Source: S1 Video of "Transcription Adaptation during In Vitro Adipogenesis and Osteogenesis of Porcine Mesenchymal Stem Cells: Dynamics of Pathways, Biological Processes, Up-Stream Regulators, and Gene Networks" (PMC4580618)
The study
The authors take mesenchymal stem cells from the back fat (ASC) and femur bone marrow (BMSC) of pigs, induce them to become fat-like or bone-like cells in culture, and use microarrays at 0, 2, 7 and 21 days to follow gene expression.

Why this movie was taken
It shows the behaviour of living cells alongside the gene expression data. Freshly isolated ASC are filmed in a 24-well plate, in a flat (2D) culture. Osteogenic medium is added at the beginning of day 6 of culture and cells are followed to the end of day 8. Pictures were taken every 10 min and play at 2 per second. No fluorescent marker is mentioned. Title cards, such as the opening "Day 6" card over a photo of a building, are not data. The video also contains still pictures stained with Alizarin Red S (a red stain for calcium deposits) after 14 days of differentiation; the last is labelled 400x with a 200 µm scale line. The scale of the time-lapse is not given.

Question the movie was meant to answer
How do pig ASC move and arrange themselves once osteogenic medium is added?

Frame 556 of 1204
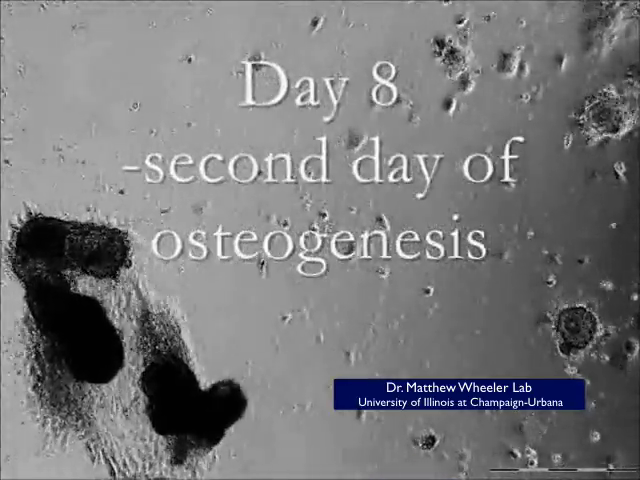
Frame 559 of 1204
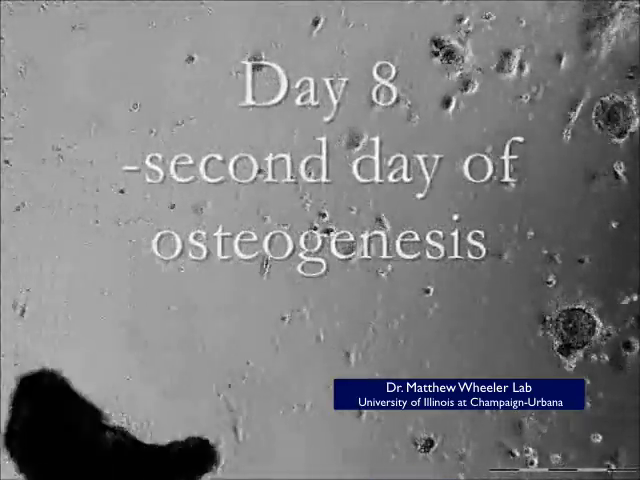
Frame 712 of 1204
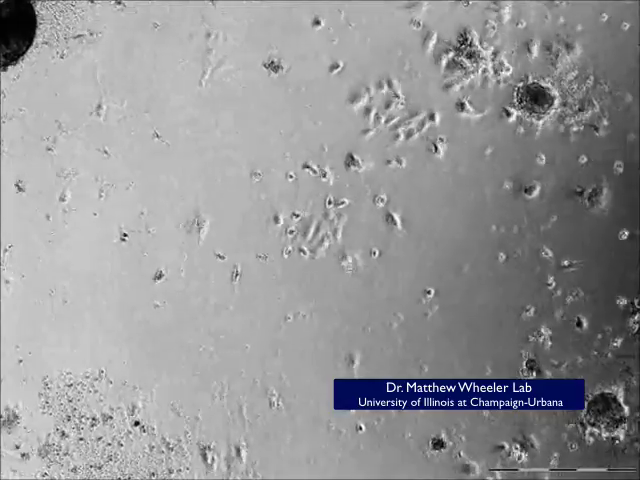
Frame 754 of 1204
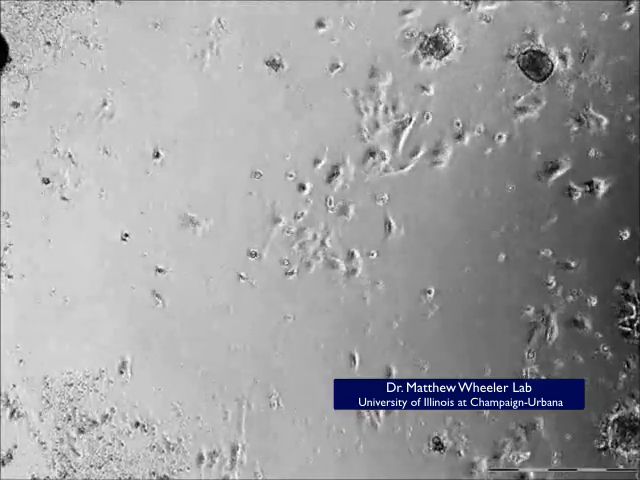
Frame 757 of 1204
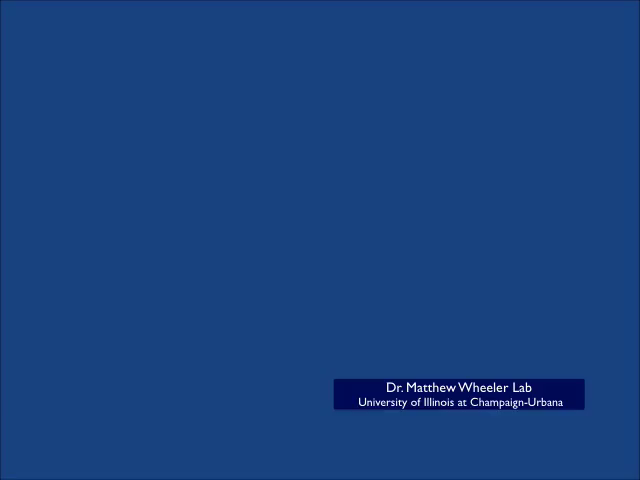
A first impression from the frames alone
Contracted tissue leaves a granular footprint in one resting place but little in the place it occupied before. Seen: as the opaque body withdraws (585 to 619), it uncovers a dense granular carpet whose upper edge roughly matches where the body lay. The carpet then stays largely fixed to 754, and a similar patch lies beside the second dense body. The thick cords that stood higher in the same field from 535 to 556 leave almost clean plastic at 559. This qualifies note 12, which proposed that granules form wherever thick tissue rests. Inference: footprint formation may depend on dwell time (short at the first site, longer at the second), on real basal contact, or on dying cells shed late. Candidates are matrix and membrane left at adhesions, matrix vesicles, apoptotic fragments, or early mineral. If it is a calcifying deposit, it would be a second mineral site outside the nodules.

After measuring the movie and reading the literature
Grains left under a collapsed cell clump
In one field, a sheet of pig fat stem cells that balled up left a carpet of fixed grains where the clump last lay but almost none where its thick cords had lain just before, and whether the grains were printed by contact or shed later cannot be told from this movie.

What cannot be answered comes first: there is one field, no second movie and no stain at this stage, so what the grains are and why they form are untested.

On day 8 the cell sheet peels back, thickens into opaque cords (about 529-556) and by 559 is one dense body in the lower left. As that body slides away it uncovers a carpet of grains. The cord site stays nearly bare. At frame 700 the carpet held 212 grains in 13,809 pixels, the cord site 28 in 20,986 and never-covered plastic 15 in 14,257. Small boxes from carpet and cord sites do not overlap. The far field moves no more than usual across the collapse, the bare site stays bare when the video coding refreshes, and the carpet keeps its pattern for 90 frames. The first reader's observation therefore stands, for this field.

The cause does not resolve. If grains were printed by contact, plastic outside the body should stay bare. It gained grains in 3 of 6 rim sectors at the lower site and in 3 of 3 near bins at the upper left, where a farther control bin stayed at or near zero. That favours shedding. But 3 of 6 sectors gained nothing and the carpet's upper edge is sharp. Six of 8 groups of pixels were already dense when first readable, as a footprint predicts. Only one group clearly filled after uncovering, from 2-3 to 9 grains, and it later fell to 4. My earlier zero counts there lay between coding refreshes and are not relied on.

Dwell time is likewise open. Texture does not rise with time covered, yet ground last covered before 583 held fewer grains (9.8 per 1000) than ground covered longer (17.8). Early ground is also edge ground, and cover time rises together with time since collapse. The cords may have left too soon, or never touched the plastic.

The upper patch changes faster than the lower carpet and spreads outward, so some of it may be living cells or fragments on the move.

I give late shedding about even odds, a contact footprint about 30%, moving cells about 15%. Sheet collapse into clusters, nodule formation by these cells and membrane deposits by stem cells are known. The source paper cites the video only for nodule formation, and Fig 8 shows endpoint nodules. What is left is a small, unreplicated contrast, with a mineral role purely speculative.

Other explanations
1) Contact footprint (matrix, retraction fibres, migrasomes), with or without a dwell threshold: about 30%. For: sharp upper edge, 3 of 6 sectors with no outside gain, 6 of 8 cohorts dense on exposure, lower density on ground last covered before 583 (9.8 versus 17.8). Against: gains on never-covered ground; the spread sheet left nearly clean plastic; texture SD flat with cover time. The cords' stay (at most about 21-27 frames) may simply have been too short, or the cords may not have touched the plastic: neither is excluded.
2) Living small cells or fragments moving out of the body: about 15%. For: upper patch spreads outward and decorrelates faster than the carpet. Against for the carpet: it is fixed.
3) Early mineral: about 3%. No calcium readout at this stage. Day-14 Alizarin stills show diffuse red patches between nodules, but not this field or time.
4) Codec, focus or stage artefact making the site contrast: about 2%. Blur does affect onset timing.

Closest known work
Nearest opened: PMC3296722 (passages), same group and cell type: ASC in osteogenic medium move into large clusters and nodules; 12 h time-lapses. Same: clustering. Differs: passages read do not mention a granular deposit.
PMC10008632 (passages): smooth-muscle sheets tear off the substrate and contract into 3D clusters. Same: collapse. Differs: no residue in passages read.
PMC9926842 (passages): MSCs leave migrasome networks on the substrate after membrane retraction, some cell-free. Same: deposits left by MSCs. Differs: single-cell scale; identity of our grains unknown.
PMC10337089 (not opened; abstract): apoptotic bodies, background.
Left as new: only the contrast between two resting places of one collapsing sheet, n = 1 field. Shedding of debris by aggregates is established knowledge, not shown by a paper I opened.

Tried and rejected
Filling after uncovering as strong evidence for shedding: withdrawn. The near-zero counts at 574-580 fall between codec refreshes, and at 571 the same cohort already had 3 of 525 px. 'Halo all round the edge': withdrawn, 3 of 6 sectors. 'No dwell effect': withdrawn, because texture SD and granule counts disagree. Hidden cut or stage shift: none found. Drifting carpet: rejected. First ring 5-20 px outside was contaminated by live cells. Granules under the sheet before collapse cannot be seen through the cells. Scale bar has no legible label and the frame-to-time ratio was not established.

